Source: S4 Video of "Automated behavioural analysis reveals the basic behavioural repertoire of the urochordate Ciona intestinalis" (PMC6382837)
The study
The authors film free-swimming larvae of the tunicate Ciona intestinalis, track them automatically (ToxTrac), and use unsupervised clustering of speed, acceleration and turning to sort their movement into behavioural modes.

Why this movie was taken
It is an example recording of one animal with the classifier's output drawn on it, used to check modes against the original video. The larva is in a round agarose arena (10 mm in diameter, 3 mm high) in artificial sea water under infrared light. The tracked point is mostly the head. Blue text gives the number and name of the mode currently assigned; numbers run roughly from slow to fast. Coloured dots are tracked positions over the 50 frames used for the assignment: by the movie legend, red is the 25 preceding and green the 25 succeeding (a figure legend in the paper states the reverse). Behavioural recordings were made at 30 frames/s; the playback rate, and this animal's age, temperature and treatment, are not stated. There is no printed clock or scale bar.

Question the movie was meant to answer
How does the larva move over time, and does the assigned label match the visible movement?

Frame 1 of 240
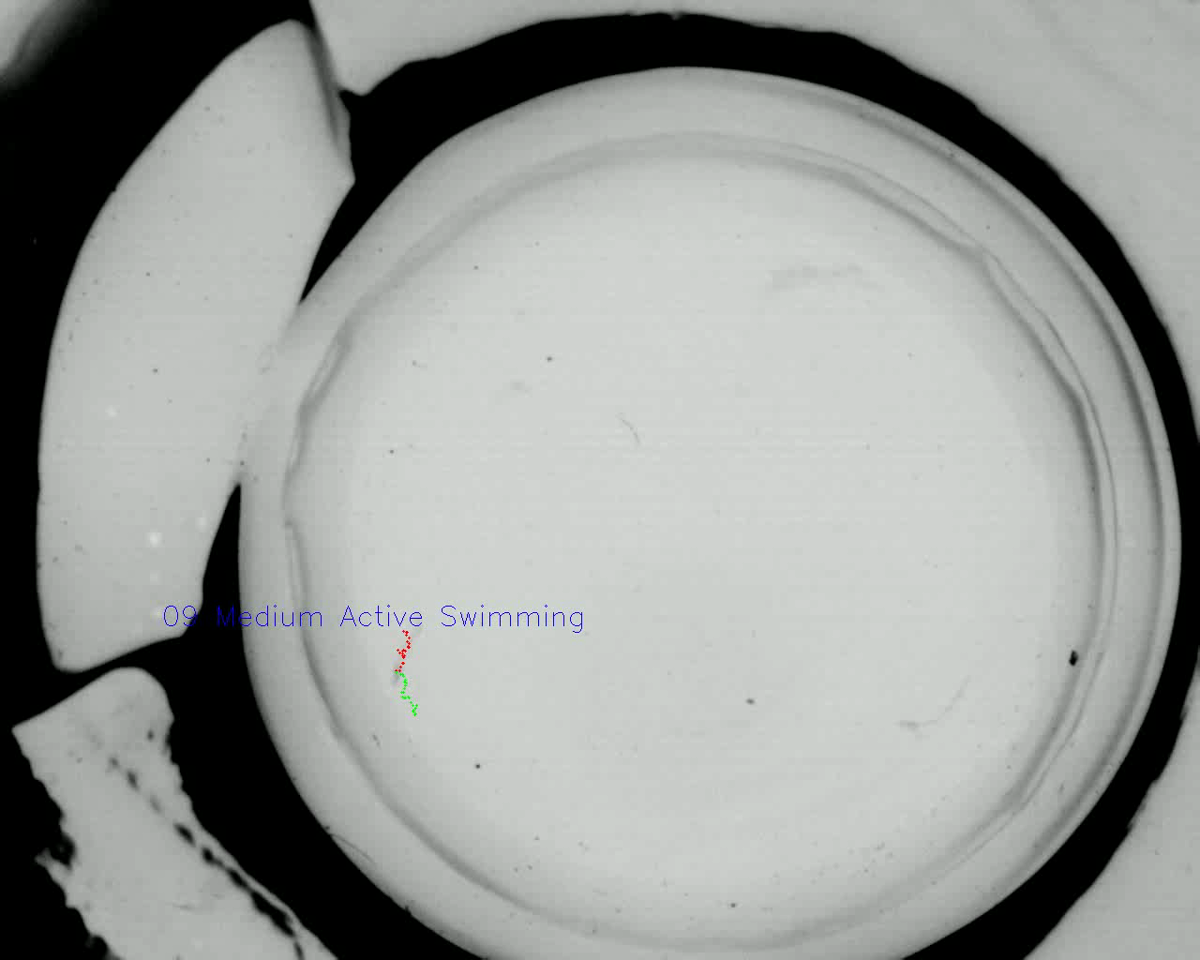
The animal is a tunicate larva, a non-feeding chordate tadpole whose main tasks are to disperse and settle. Other work gives its layout: the head carries adhesive papillae and a small brain with a light-sensing ocellus and a gravity-sensing otolith, and the tail holds a stiff notochord flanked by two bands of muscle cells. Cholinergic motor neurons excite each band, and crossed inhibition, probably glycinergic, helps the two sides alternate, so bends run down the tail and push the larva forward. The brain adjusts when and how strongly this circuit runs, and the recording asks whether that output falls into recognisable modes.

Here the larva is a faint smudge where the two halves of the plotted path meet, inside the arena near its wall. It is travelling: the 50 positions span roughly a tenth of the arena, about 1 mm or one typical body length, in about 1.7 s if these are consecutive 30 frames/s samples. The path zigzags around a gently bent course, as expected if the head yaws against tail strokes, though tracking jitter could add to this. Modest, sustained progress fits "Medium Active Swimming". Tail beats are not resolved, and since the sources disagree on dot order, the heading must wait for later frames.

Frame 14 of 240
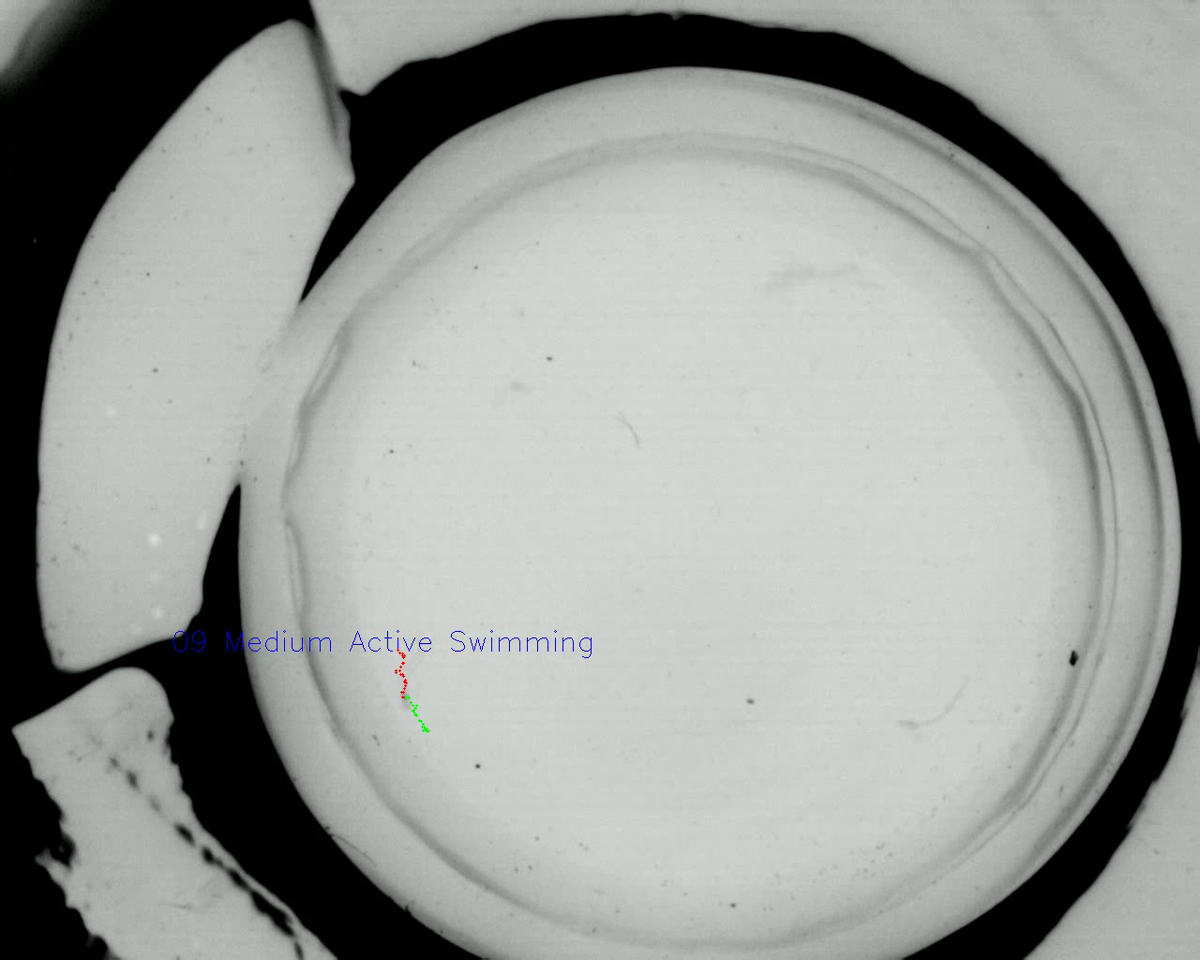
The larva keeps swimming at a steady, moderate pace, so its motor circuit is probably still driving alternating tail bends without a pause. Its head advances about 0.3 mm roughly parallel to the nearby wall, or about 0.7 mm/s if these are consecutive 30 frames/s samples. The head moves off one half of the plotted path and onto the other. This settles the heading and supports the movie legend rather than the figure legend on which positions are still to come.

A faint streak, probably the tail, trails behind the head, mostly on the arena-centre side of the path, but individual strokes remain unresolved. The path ahead keeps a nearly constant distance from the wall and zigzags less, so it curves gently with the arena. A small asymmetry in left and right muscle output could steer this way, although body roll or flow near the wall could too. The furthest upcoming positions now bunch together, suggesting that the larva will soon slow. "Medium Active Swimming" still fits its present movement, since that slowing has not yet happened.

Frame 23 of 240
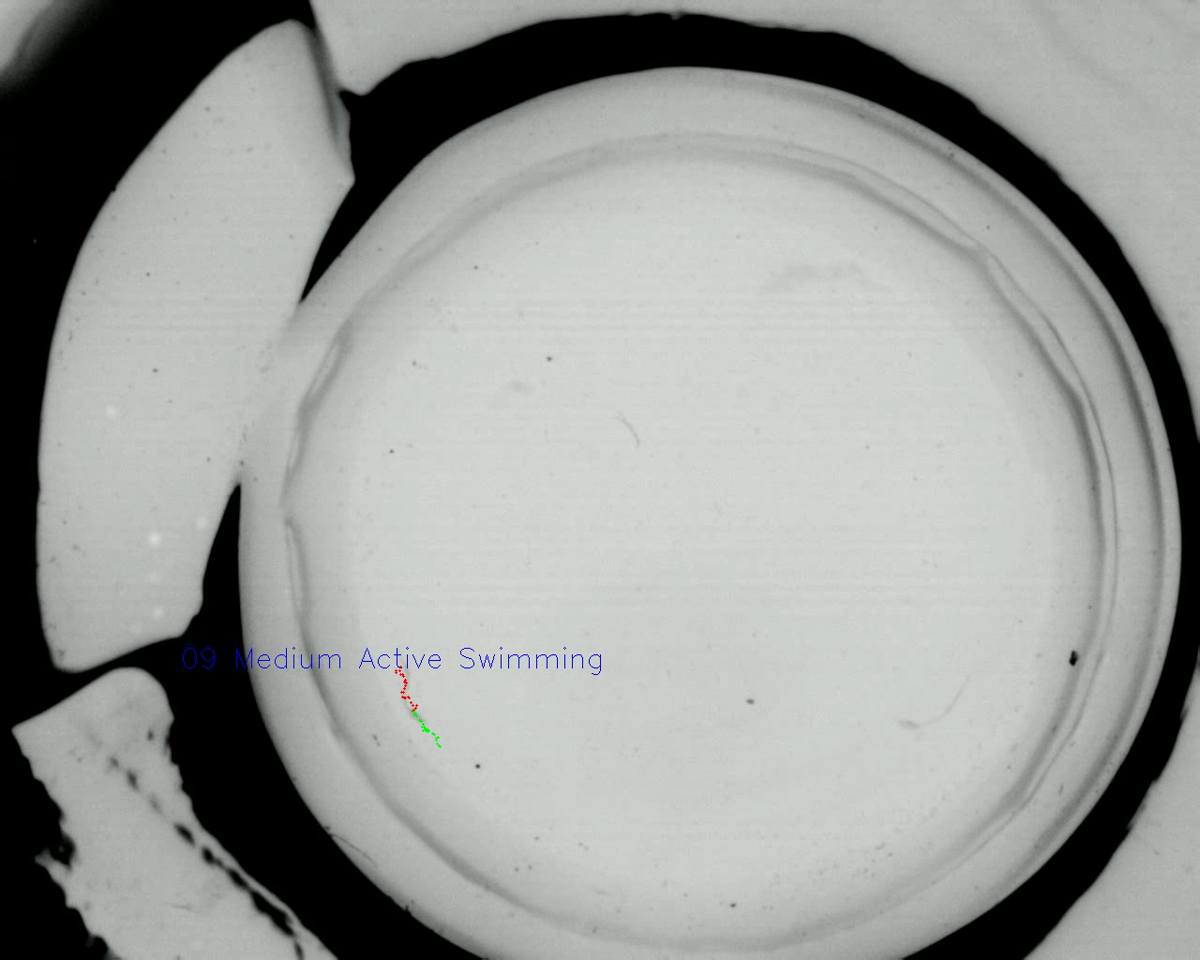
The larva keeps swimming, and its motor circuit is probably still supplying regular bouts of tail bending. Its head advances about 0.2 mm, or roughly 0.7 mm/s if these are consecutive 30 frames/s samples, matching the earlier pace. The faint streak behind the head, probably the tail, lies first to one side of the path and later to the other. This fits alternating contraction of the two muscle bands. Other work puts Ciona tail flexions at 10-40 Hz (PMC8688927), too fast for 30 samples per second to follow reliably, so this sampling cannot give the rhythm.

The upcoming positions now extend past the cluster I took as a sign of slowing, so that cluster marks at most a brief lull. The course still curves along the wall, keeping just under 1 mm away. A steady left-right bias in muscle output or water flow near the wall could produce this curve; wall sensing is not shown. "Medium Active Swimming" still fits.

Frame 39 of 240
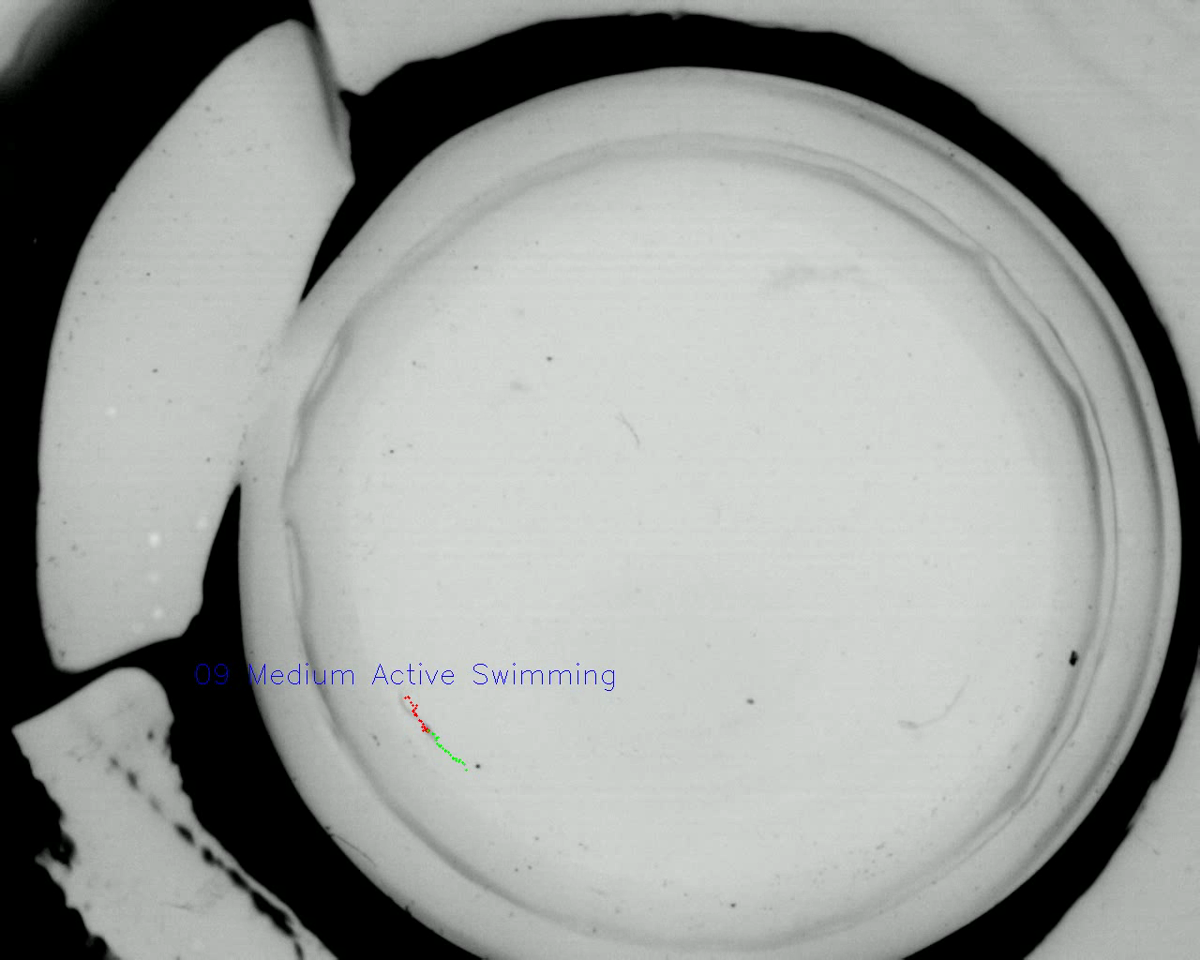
The larva keeps swimming along the wall but briefly loses speed, so its thrust probably weakens for a few tail strokes without the motor circuit shutting off. Its head advances about 0.25 mm overall. Most of that comes in the first half, at near 0.7 mm/s, with only about 0.25 mm/s in the second half if these are consecutive 30 frames/s samples. The faint tail shows on the arena-centre side through the middle of the interval and toward the wall at the end, so bending continues through the slow stretch. The cluster of positions noted earlier now lies just behind the head, which supports reading it as a short lull rather than a stop. Weaker motor-neuron drive or less effective tail bends could cause it, but so could a short climb or dive in the 3 mm deep chamber, which a view from above would register as slowing.

The positions still ahead are evenly spaced and less zigzag, predicting a return to about 0.7 mm/s with less head yaw. "Medium Active Swimming" still fits the 50-frame window, which is too long to isolate such a brief dip.

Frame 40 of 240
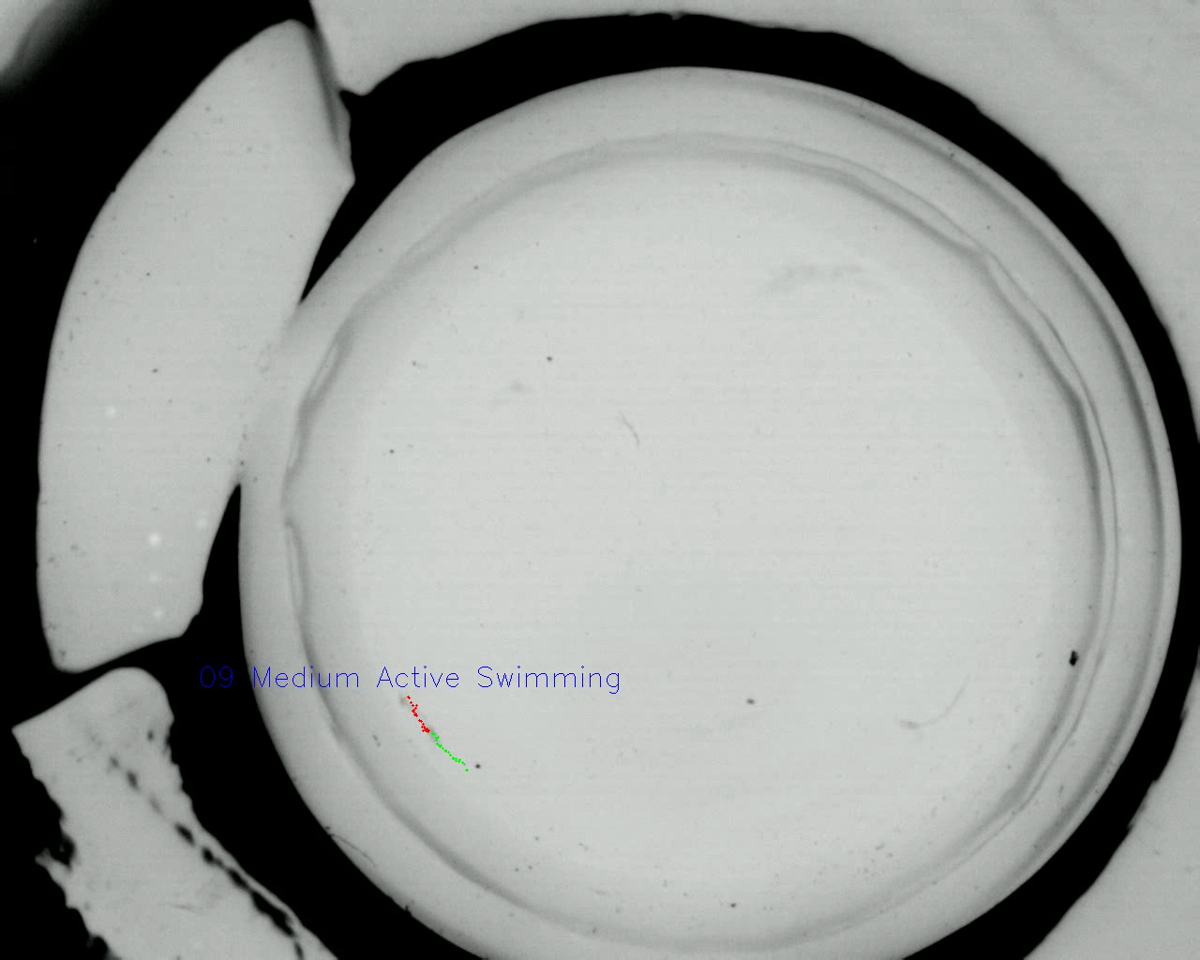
The larva is still swimming, and its head takes one step of about 0.07 mm forward along the wall-following course, out of the cluster of positions that marked the lull. That direction fits thrust recovering as the tail muscle bands work effectively again, and it weakens the idea of a lasting stop. If this is a single 30 frames/s sample, the step is equivalent to roughly 2 mm/s, well above the 0.7 mm/s average. However, one sample can combine forward travel with head yaw from a tail stroke and tracking jitter, so it does not show a real burst or a change in motor drive.

The positions just ahead keep the same heading and show no such continued speed, so a return to the moderate pace remains more likely. "Medium Active Swimming" still fits; nothing here suggests a switch of mode.

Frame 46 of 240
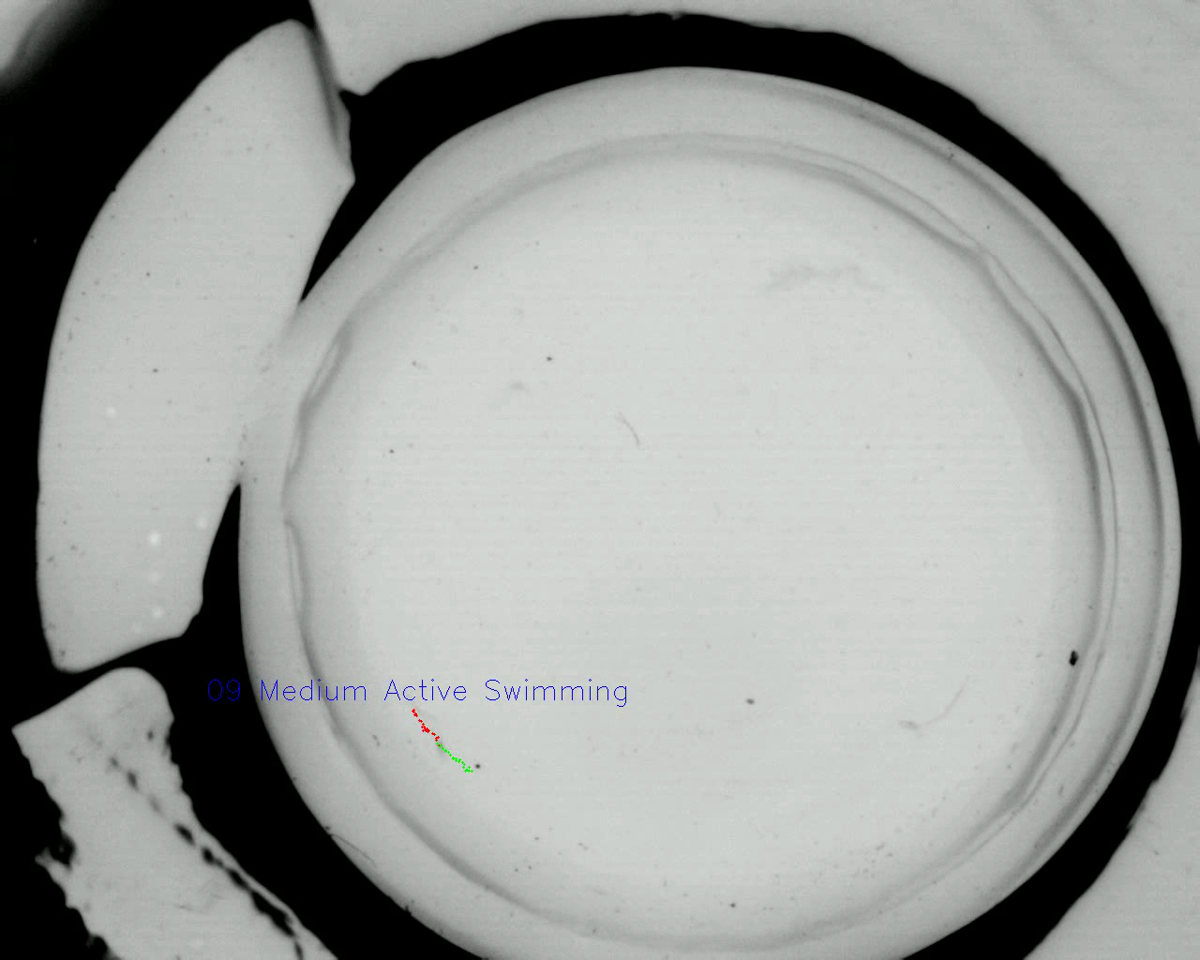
The larva has recovered from its lull, so its tail bends are probably producing useful thrust again. Its head advances about 0.2 mm along the same course beside the wall, or roughly 0.9 mm/s if these are consecutive 30 frames/s samples. The large single step noted just before was therefore not the start of a sustained burst.

The advance is uneven: midway the head shifts slightly back to the side, then moves forward again. A faint smudge about half a body length behind it, probably the tail, also changes sides. Together these fit head yaw as the left and right muscle bands alternate, although tracking jitter is of similar size and the sampling still hides the beat rhythm.

The furthest upcoming positions now crowd together, hinting at another slowdown, but the last such cluster proved only a brief dip. "Medium Active Swimming" still fits.

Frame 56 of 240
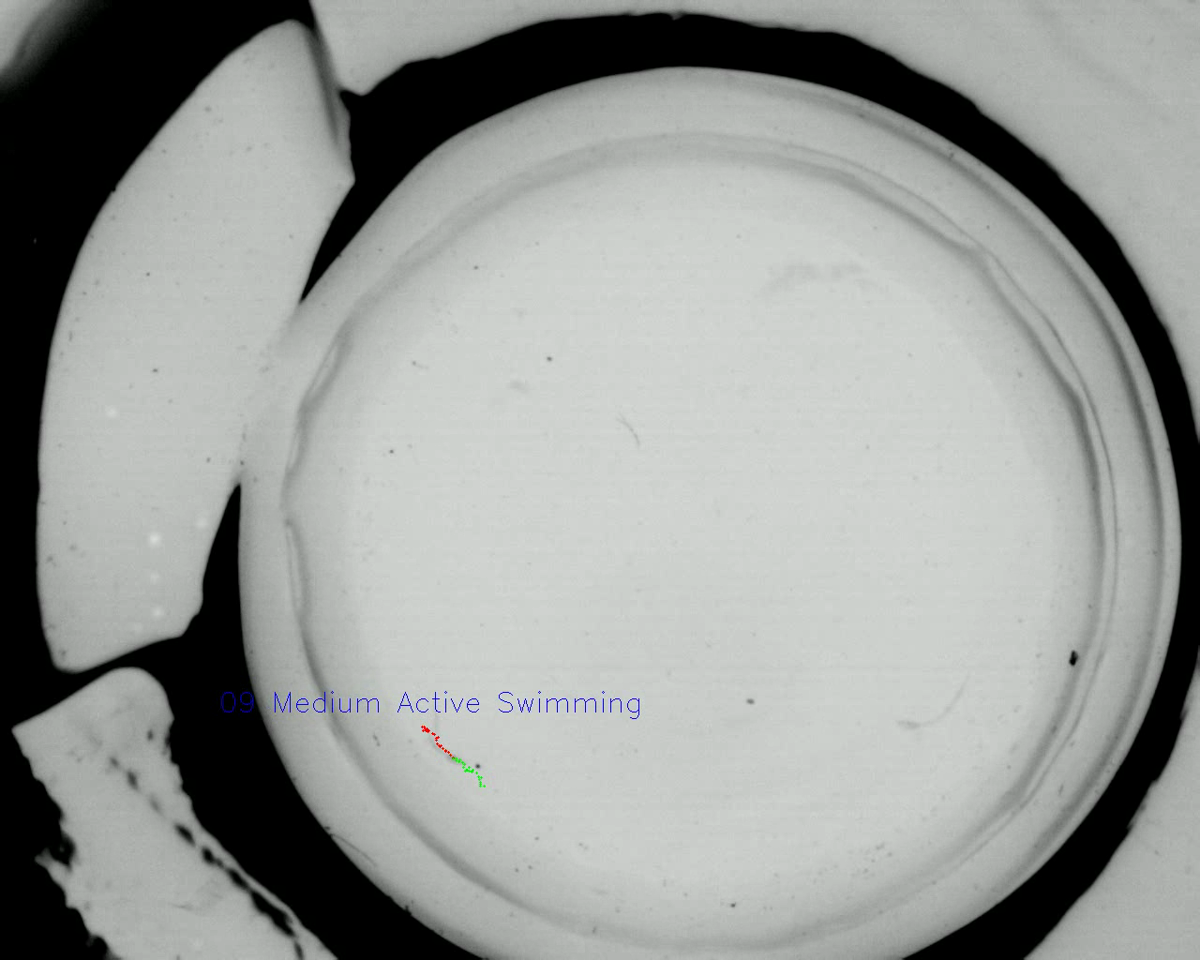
The larva keeps up its moderate swimming, but its head moves in pulses that seem tied to large tail bends. It gains about 0.2 mm, roughly 0.6 mm/s if these are consecutive 30 frames/s samples. The head slips back slightly at the start and again just before the end, by about 0.05 mm each time, with steady advance between. At both slips the faint tail is bowed widely toward the arena centre while the trunk points toward the wall, and one sample later the tail is back close to the path. Recoil of the head during a strong stroke fits this better than a pause in motor drive, although the tracked point may also shift along the body when it bends, and samples this sparse could miss strokes in between.

The crowded positions noted last time now extend onward with sideways scatter, so they no longer clearly predict a slowdown. The path ahead also bends more toward the wall. A left-right bias in muscle output or body roll could steer it there, although a stationary dark speck beside the route could disturb tracking. Net progress is similar before and after the current position, so "Medium Active Swimming" still fits.

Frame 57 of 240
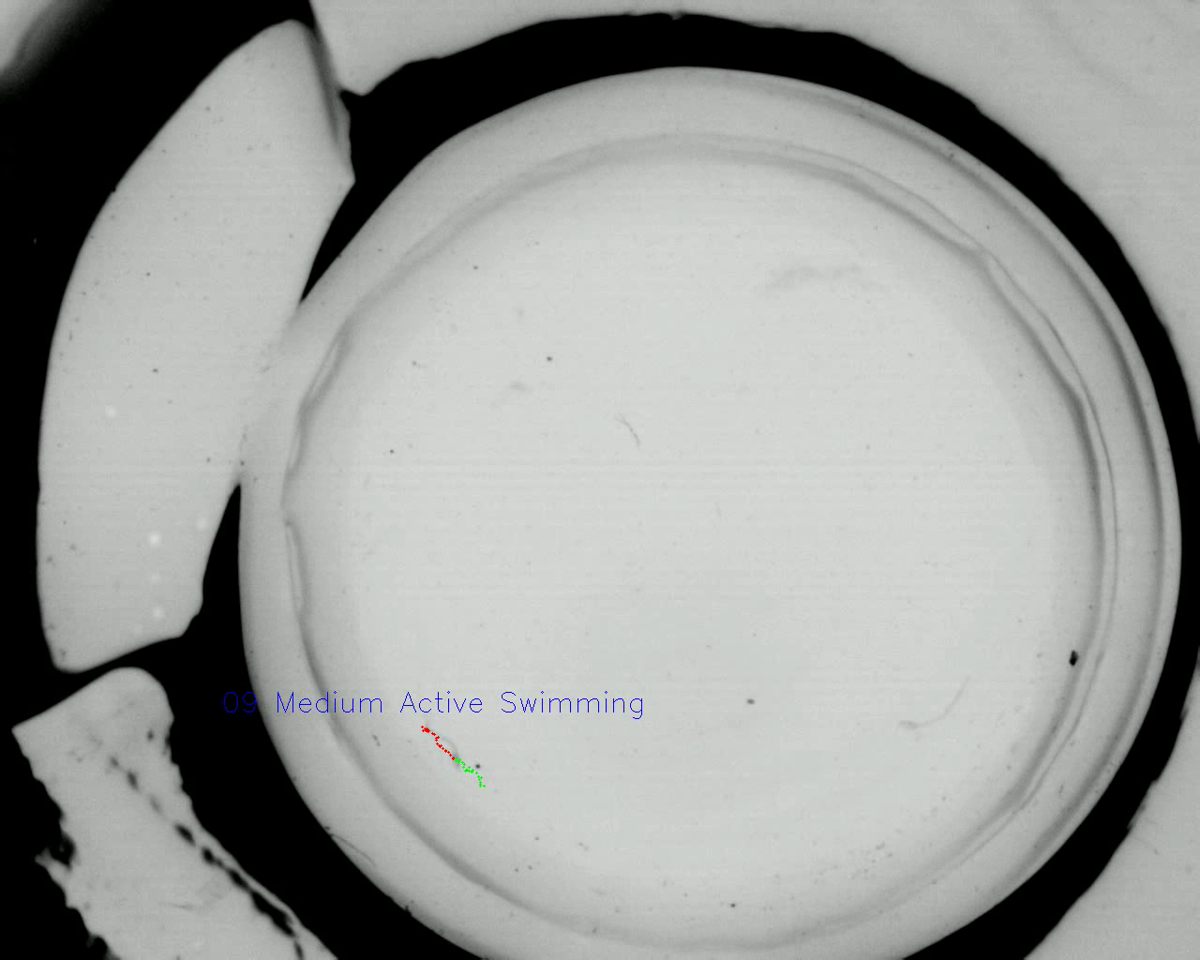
The larva takes one small step on, so the near-hold at the end of the last interval was probably no more than a trough between pulses of thrust, and the tail motor circuit need not have stopped. Its head shifts by about 0.04 mm, equivalent to roughly 1 mm/s if this is a single 30 frames/s sample. Only part of that is forward travel. The step points slightly toward the arena centre relative to the wall-following course, as a brief head yaw during a tail stroke would produce, although tracking jitter is of similar size.

One sample cannot show a change in muscle output or a turn away from the wall, and the positions still ahead keep the route described before, including its later bend toward the wall. The surrounding window is almost unchanged, so "Medium Active Swimming" still fits.

